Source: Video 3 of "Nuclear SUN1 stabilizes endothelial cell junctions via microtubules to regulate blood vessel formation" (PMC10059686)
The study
The authors reduce or remove SUN1 in mouse retina, zebrafish embryos and cultured human endothelial cells, and examine blood vessel sprouting, cell-cell junctions and the cytoskeleton.

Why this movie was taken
It is the control for live imaging of zebrafish embryos depleted of Sun1b with a morpholino. This embryo was injected at the one-cell stage with a non-targeting morpholino. It carries Tg(fli:LifeAct-GFP), which labels the actin cytoskeleton of endothelial cells (green), so the vessels are seen. The vessels of interest are the inter-segmental vessels (ISVs), which sprout from the dorsal aorta. The embryo was anaesthetised, embedded in agarose and filmed on a confocal microscope at 28.5°C. Single panel; A, anterior (left); P, posterior (right). The printed clock runs from 26 to 36 hours post fertilization (hpf). Images were acquired every 15 min; the file holds more frames than that interval needs, so some repeat or nearly repeat. Scale bar 20 µm.

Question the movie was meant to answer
How do the inter-segmental vessels of a control embryo behave between 26 and 36 hpf?

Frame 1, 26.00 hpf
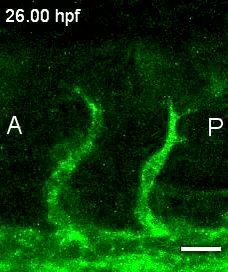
Endothelial cells are building the first vessels that sprout within the trunk; the aorta and cardinal vein beneath assembled earlier from precursor cells. Each inter-segmental vessel (ISV) leaves the dorsal aorta as a short chain of cells that climbs dorsally between the somites. In zebrafish generally, VEGF signalling drives a tip cell to extend actin-rich filopodia and migrate, while Notch damps VEGF-receptor signalling in the trailing cells so that they do not become tips too (PMC8977097); VE-cadherin junctions join the chain. At the level of the dorsal neural tube, tip cells normally branch forward and backward, meet their neighbours and form the dorsal longitudinal anastomotic vessel (DLAV).

SUN1 spans the inner nuclear membrane and, through the LINC complex, couples the nucleus to the cytoskeleton, so its loss could alter how these cells extend, retract and adhere. This embryo, given a non-targeting morpholino, sets the baseline.

At 26 hpf, two ISVs are in mid-sprouting. Both are rooted in the LifeAct-rich aorta and bend along the way, probably following the somite boundaries. The anterior sprout reaches slightly further dorsally and tapers to a thin, anteriorly directed process. The posterior one ends in a slender dorsal extension with fine side protrusions, probably filopodia sampling the tissue posteriorly. The tips remain separate, with no DLAV between them. LifeAct reports actin, so it cannot show whether either sprout has a lumen or carries blood.

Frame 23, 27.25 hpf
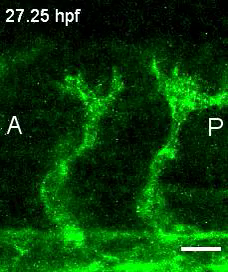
Both tip cells have switched from climbing to branching along the body axis, the step that normally precedes DLAV assembly. The posterior ISV leads. One of its fine posterior protrusions at 26 hpf lay about where a blunt side process then appeared. That process thickened into an actin-rich arm and by 27 hpf ran posteriorly out of view, so contact with the next ISV cannot be judged. The same tip gained about 20 µm dorsally, sends a thin process anteriorly, and has spread into a broad sheet above a narrowed stalk. Probably the tip cell's body has moved up into the fork, stretching its rear.

The anterior ISV forked more slowly and now carries two arms, one toward each neighbour. Its posterior arm and the facing process remain separated. The actin-rich swelling midway along the posterior stalk may be a cell body or a junction between cells; LifeAct alone cannot distinguish them. Both sprouts remain rooted in the aorta while their tips extend.

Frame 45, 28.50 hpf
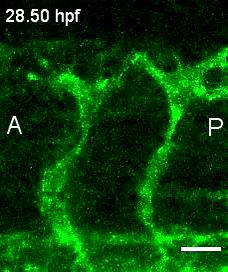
The two ISVs appear to be making first contact, the start of a DLAV segment. The anterior sprout's posterior arm swung from pointing dorsally to reaching toward its neighbour. The gap between the facing arms was still about 13 µm at 28.25 hpf, but a thin, weak actin-containing strand spans it by 28.5 hpf. This is probably filopodial contact. In zebrafish generally, VE-cadherin and ZO-1 then gather at such contacts and stabilise them, but LifeAct cannot show whether a junction has formed.

From 27.75 hpf the posterior tip also sent out a second, more dorsal arm that curves over the first, and the two enclose a gap that persists. That gap is more likely tissue caught between branches than a lumen.

The actin-rich swelling on the posterior stalk climbed about 20 µm to just below the fork. It is therefore not a fixed feature: a following cell's body or a junction carried along by moving cells would fit. The anterior stalk is broad below and narrow above, perhaps because cells are entering from the aorta. A LifeAct-rich strand now runs from its base ventrally across the aorta's flank; it could be the tail of a cell leaving the aortic wall, or a link with something more ventral, such as an early sprout from the cardinal vein.

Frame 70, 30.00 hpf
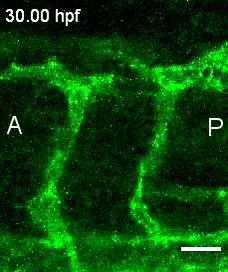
The first bridge between the two ISVs did not hold. The strand was gone by 28.75 hpf, so the contact I proposed earlier was at most transient. The facing arms then came closest at 29.25-29.5 hpf, when the posterior ISV's process extended above the anterior arm, but 4-6 µm still separated their clear edges, and by 30 hpf the gap had widened to about 8 µm. The tip cells are probably still probing and retracting, without yet forming a lasting junction, though a process too thin or out of focus to detect could still link them.

Elsewhere the dorsal vessel is consolidating. The anterior ISV's forward arm, patchy before, became continuous and reached beyond the view by about 29.5 hpf. The posterior ISV's two rear arms closed most of the space between them, supporting trapped tissue rather than lumen.

Both upper stalks widened, while the posterior stalk thinned lower down as its bright swelling merged into the fork. Following cells moving dorsally would explain this, stretching the rear while it stays anchored to the aorta.

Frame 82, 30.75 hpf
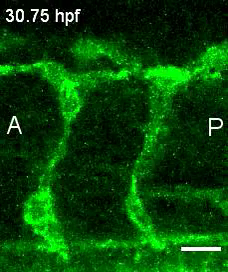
The two ISVs are rebuilding their bridge, more substantially than at first contact. By 30.25 hpf the anterior ISV's posterior arm had drawn out into a tapered strand reaching the facing process. It thickened by 30.5 hpf and now ends in an actin-rich tip; signal over the last few micrometres is weaker but stays well above background at all three time points, unlike the first strand, which was lost within 15 minutes. A new junction could be assembling there, but LifeAct cannot confirm it. A blurrier process runs above this arm from the same meeting point; it may be a second branch of the posterior tip cell or part of the opposite side's DLAV.

The anterior ISV's cell mass is separating into a bulge below the fork and one near the aorta, joined by a thinned stalk. The lower bulge, spread and angular at 30.25 hpf, abruptly compacted into a bright rounded body at 30.5 hpf, then showed an actin-rich rim around a dimmer centre. Mitotic rounding is a leading explanation, since zebrafish ISV stalk cells round up before dividing (PMC4610218); a contracted cell body around its nucleus or an early lumen could look similar. No separation into daughters is visible.

Actin also concentrated at the posterior fork, where the arms have nearly merged.

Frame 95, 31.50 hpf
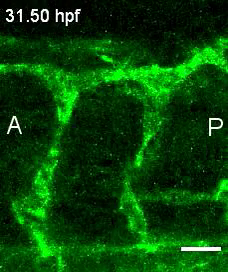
The bridge between the two ISVs has gone from a weak link to a thick, uniform one, the strongest sign yet of a DLAV segment forming. At 31-31.25 hpf the anterior arm still met its neighbour across a narrow dim stretch edged by fine processes, although LifeAct there remained above background, as it has since 30.25 hpf. By 31.5 hpf strong signal runs across the meeting point. The neighbours have probably adhered and broadened their contact, but overlap could look the same, and the earlier failure means persistence is the test.

The posterior tip's rear arms merged by 31 hpf, closing the gap between them. Actin concentrated at that fork then spread through a triangular sheet as the arm thickened.

The anterior ISV's rounded lower body has come apart along the stalk: by 31.5 hpf one actin-rich mass lies roughly 15 µm further dorsally and an angular one stays behind near the aorta. Daughters of a stalk-cell division would fit, because zebrafish stalk cells divide across the sprout's long axis (PMC4610218); a follower cell climbing away from its neighbour would look alike without a nuclear marker. The posterior stalk has dimmed and thinned midway to a nearly empty stretch below a sharply tapered upper cell, perhaps stretched between cells, while its base widened around a dim centre: a nucleus or early lumen.

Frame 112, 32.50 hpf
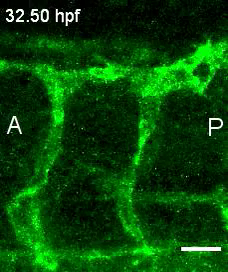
The bridge between the ISVs has passed its first persistence test: it lasts the hour, so stable adhesion is now likelier than another brief touch. It is still being remodelled. Signal dimmed and notched beside the posterior fork around 32 hpf, and LifeAct then concentrated in an elongated patch midway along the bridge, with dimmer but continuous signal on both sides. In zebrafish, the first spot-like junction at such anastomoses expands into a ring between the tip cells and elongates along the vessel, with actin-rich lamellipodia at its poles (PMC6119192); this patch may be that overlap, though no junction marker confirms it.

Both stalks are becoming more continuous. The anterior stalk lost its thin neck, and the posterior stalk filled its nearly empty midsection by 32.25 hpf. Paired actin-rich edges flank dimmer centres, suggesting stretched cells side by side or early tube formation. The anterior base widened into a loop, perhaps around a cell body or trapped tissue; secondary sprouts from the cardinal vein normally reach ISVs from about this stage (PMC6737902), so an incoming venous cell is also possible.

The posterior ISV's rear arm remains exploratory: a ventral protrusion now encloses a new gap. The straight band running posteriorly from this stalk at the level of the horizontal myoseptum has been there faintly since 26 hpf and only brightened, so it is probably tissue at the myoseptum rather than a new vessel branch.

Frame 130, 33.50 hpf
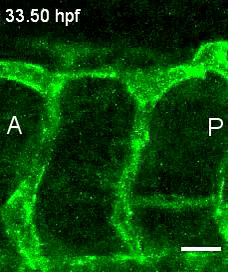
The DLAV is shifting from exploration to consolidation. The posterior ISV's ventral protrusion merged into its rear arm: the gap it enclosed shrank from 32.75 hpf and was gone by 33.5 hpf, leaving a smooth curved edge. Closure again argues against a lumen there.

The actin patch on the bridge lengthened by 33 hpf, then thinned into a narrow strand from the anterior fork almost to the posterior fork. An elongating junctional ring between the two tip cells would fit, as would tension. Signal is weak where the strand nears the posterior fork, so this link looks less uniform than before, though not clearly broken.

Anteriorly, the DLAV arm widened to about 10 µm between 33.25 and 33.5 hpf, with actin-rich edges around a dimmer centre. It may be opening a lumen, but an incoming cell body or a focus change could look similar.

The anterior base's loop became a tapered, more filled sheet with its apex further dorsal, probably a follower cell advancing.

Beside the posterior stalk, a hooked LifeAct process at 32.75 hpf gave way at 33 hpf to a bright ring about 8 µm across, which had faded to traces by 33.25 hpf: a short-lived looped protrusion, or a labelled cell passing by. Since 30.5 hpf the aorta and DLAV have also moved about 10 µm apart, so trunk growth is itself lengthening both stalks.

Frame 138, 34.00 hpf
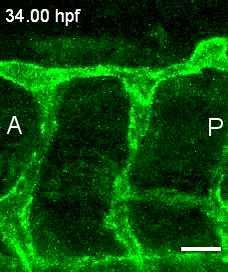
The two ISVs now share a DLAV segment that is continuous across the view. The weak stretch beside the posterior fork filled by 33.75 hpf, and by 34 hpf the strand had thickened into a band running through both forks into the posterior ISV's rear arm. The dip at 33.5 hpf was therefore remodelling rather than failure. The tip cells have probably widened their overlap after adhering, although a second cell moving in could also thicken the bridge.

The posterior fork shrank from a broad sheet to an actin-rich V, while the stalk just below it widened with paired edges around a dimmer centre. Lower down, the stalk pinched to about 3 µm. Cell mass is probably redistributing along the vessel; an early lumen remains possible.

The anterior DLAV arm keeps the width it gained. Its centre dimmed further against its edges at 33.75 hpf and only partly recovered by 34 hpf, so a flattened cell body and an opening lumen both remain possible. At the anterior ISV's base, the sheet seen earlier persists; its anterior apex is now cut off because the growing embryo has shifted anteriorly, so no new protrusion needs to be invoked there.

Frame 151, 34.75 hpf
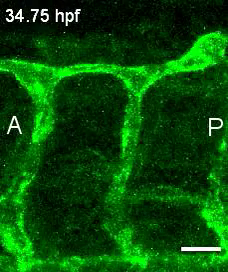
The two ISVs are turning their joined cell chains into smoother, more even vessels. The DLAV bridge has persisted, and by 34.75 hpf its band of LifeAct resolves into two thin lines about 3 µm apart. These could be the edges of an elongated tip-cell overlap or the walls of an early lumen; only a junction marker or blood flow would decide.

The posterior stalk's pinch filled in as its upper part slimmed to parallel edges, so cells are probably spreading to share the length more evenly. Its base put out a curved process, about 15 µm long and bent down toward the aorta, at 34.5 hpf that was gone by 34.75 hpf. It shows that protrusive activity has not ended; a brief touch by a venous sprout is also possible, since such sprouts approach ISV bases at this stage in zebrafish (PMC6737902).

In the anterior stalk, actin compacted into a blunt plug at 34.25 hpf above a very dim stretch, opened into a loop, then lengthened ventrally as signal below partly recovered. This could be a junctional ring between the tip cell and its follower, or a cell rear contracting and respreading. The dim stretch does not prove that the cells separated.

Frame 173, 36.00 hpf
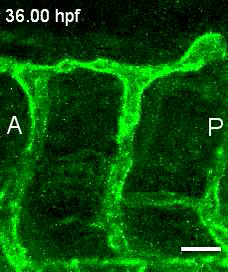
The control ISVs finish this window as a connected network whose cells are still rearranging, with their stalks becoming more tube-like. In the anterior stalk, the actin-rich structure compacts into a knot at 35.25 hpf, opens into a loop by 35.5 hpf and elongates into parallel edges about 6 µm apart by 36 hpf. The dim stretch below it fills in, so the cell chain was probably never broken.

In the posterior stalk, the lower end of the actin-rich fork moves roughly 20 µm ventrally, opposite to the earlier climb. The DLAV itself shifts only about 4 µm dorsally, so this is movement within the vessel. The tip cell may be spreading back over its follower. In the zebrafish DLAV, neighbouring cells elongate their junctions in this way, pushed by actin-rich lamellipodia that pulse with a median duration of about 6 min, and turn a unicellular vessel into a multicellular tube (PMC6119192); 15-min frames cannot resolve such pulses. Lumen opening could also separate the edges, but LifeAct shows neither junctions nor flow, and most primary ISVs are not yet perfused before a venous sprout joins them (PMC6737902).

The DLAV bridge persists and now contains two lens-shaped loops, perhaps junctional rings or local lumens. Brief dorsal spikes around 35 hpf were small, so protrusion here is now modest.

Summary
Endothelial cells build trunk vessels by collective migration: tip cells use actin-rich protrusions to climb from the aorta, followers fill the stalk behind them, and neighbouring tips adhere to form the DLAV. In zebrafish generally, VEGF and Notch assign these roles and VE-cadherin junctions hold the chain together.

At 26 hpf two ISVs were mid-climb, with separate tips. By 27.25 hpf both tips were branching along the body axis. A thin strand joined them at 28.5 hpf but had gone by 28.75 hpf. The arms probed again, coming within about 5 µm at 29.5 hpf. They re-linked weakly at 30.25 hpf, and this link stayed above background while it thickened into a uniform bridge by 31.5 hpf. It was remodelled, weakening near the posterior fork at 33.5 hpf, then thickened by 34 hpf and persisted to 36 hpf. Meanwhile an actin-rich swelling climbed the posterior stalk, probably a follower cell; a cell low in the anterior stalk rounded up at 30.5 hpf and two masses followed, probably a division; and thin stretches filled in. From 30.5 to 36 hpf the aorta and DLAV moved about 17 µm apart, so trunk growth also lengthened the stalks. From about 34.75 hpf the vessels smoothed, and paired actin edges became prominent. These suggest elongating junctions or tube formation, but LifeAct cannot separate the two.

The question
Control ISVs climb, branch at the dorsal side, retry contact until it holds, and become connected vessels rooted in the aorta. Their lasting contact at 30.25 hpf fits the usual 30-32 hpf onset of anastomosis (PMC8977097). Protrusions shift from exploratory to modest as the wall smooths. The movie answers this clearly for overall behaviour: 26 hpf shows separate sprouts, 30 hpf branched tips with a gap, 31.5 hpf the bridge, 34 hpf a continuous DLAV segment, and 36 hpf its persistence with broader, more continuous stalks. It answers only partly for mechanism, because junctions, nuclei, lumens and flow are unlabelled, and 15-min sampling misses fast filopodia and junctional lamellipodia. Two ISVs in one embryo cannot show normal variation, and SUN1's role needs the Sun1b-depleted counterpart.

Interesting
1. First contact failed, a second link formed under two hours later, and it took a further hour or so to thicken. Tip cells may need enough junctional protein or overlap before adhesion holds. The loss of the first visible strand is fairly certain; the cause is a guess. Imaging VE-cadherin or ZO-1 with LifeAct every minute or less would show whether junctions formed at the first touch.

2. In the posterior stalk, an actin-rich swelling climbed into the fork by 30 hpf, whereas after 34.75 hpf the fork's lower actin-rich end extended ventrally. Tip cells may spread back over followers once anchored dorsally. I am moderately confident in the reversal, which far exceeds tissue drift, but not that it is one cell. Mosaic labelling with nuclear and junction markers would test this.

3. The posterior ISV's rear DLAV arm carries a dorsal dome with sharp actin edges and a dimmer interior at 34 hpf, still present at 36 hpf. It could be a local lumen, a cell body, or a loop toward the contralateral DLAV; my confidence in any one is low. Nuclear labelling, full z-stacks and microangiography would distinguish them.

4. The anterior base changes shape for hours: a strand across the aorta from 28.5 hpf, then a broad triangular sheet. Cells leaving the aorta or a sprout from the cardinal vein could each explain this, and I cannot choose between them. A venous marker would decide.

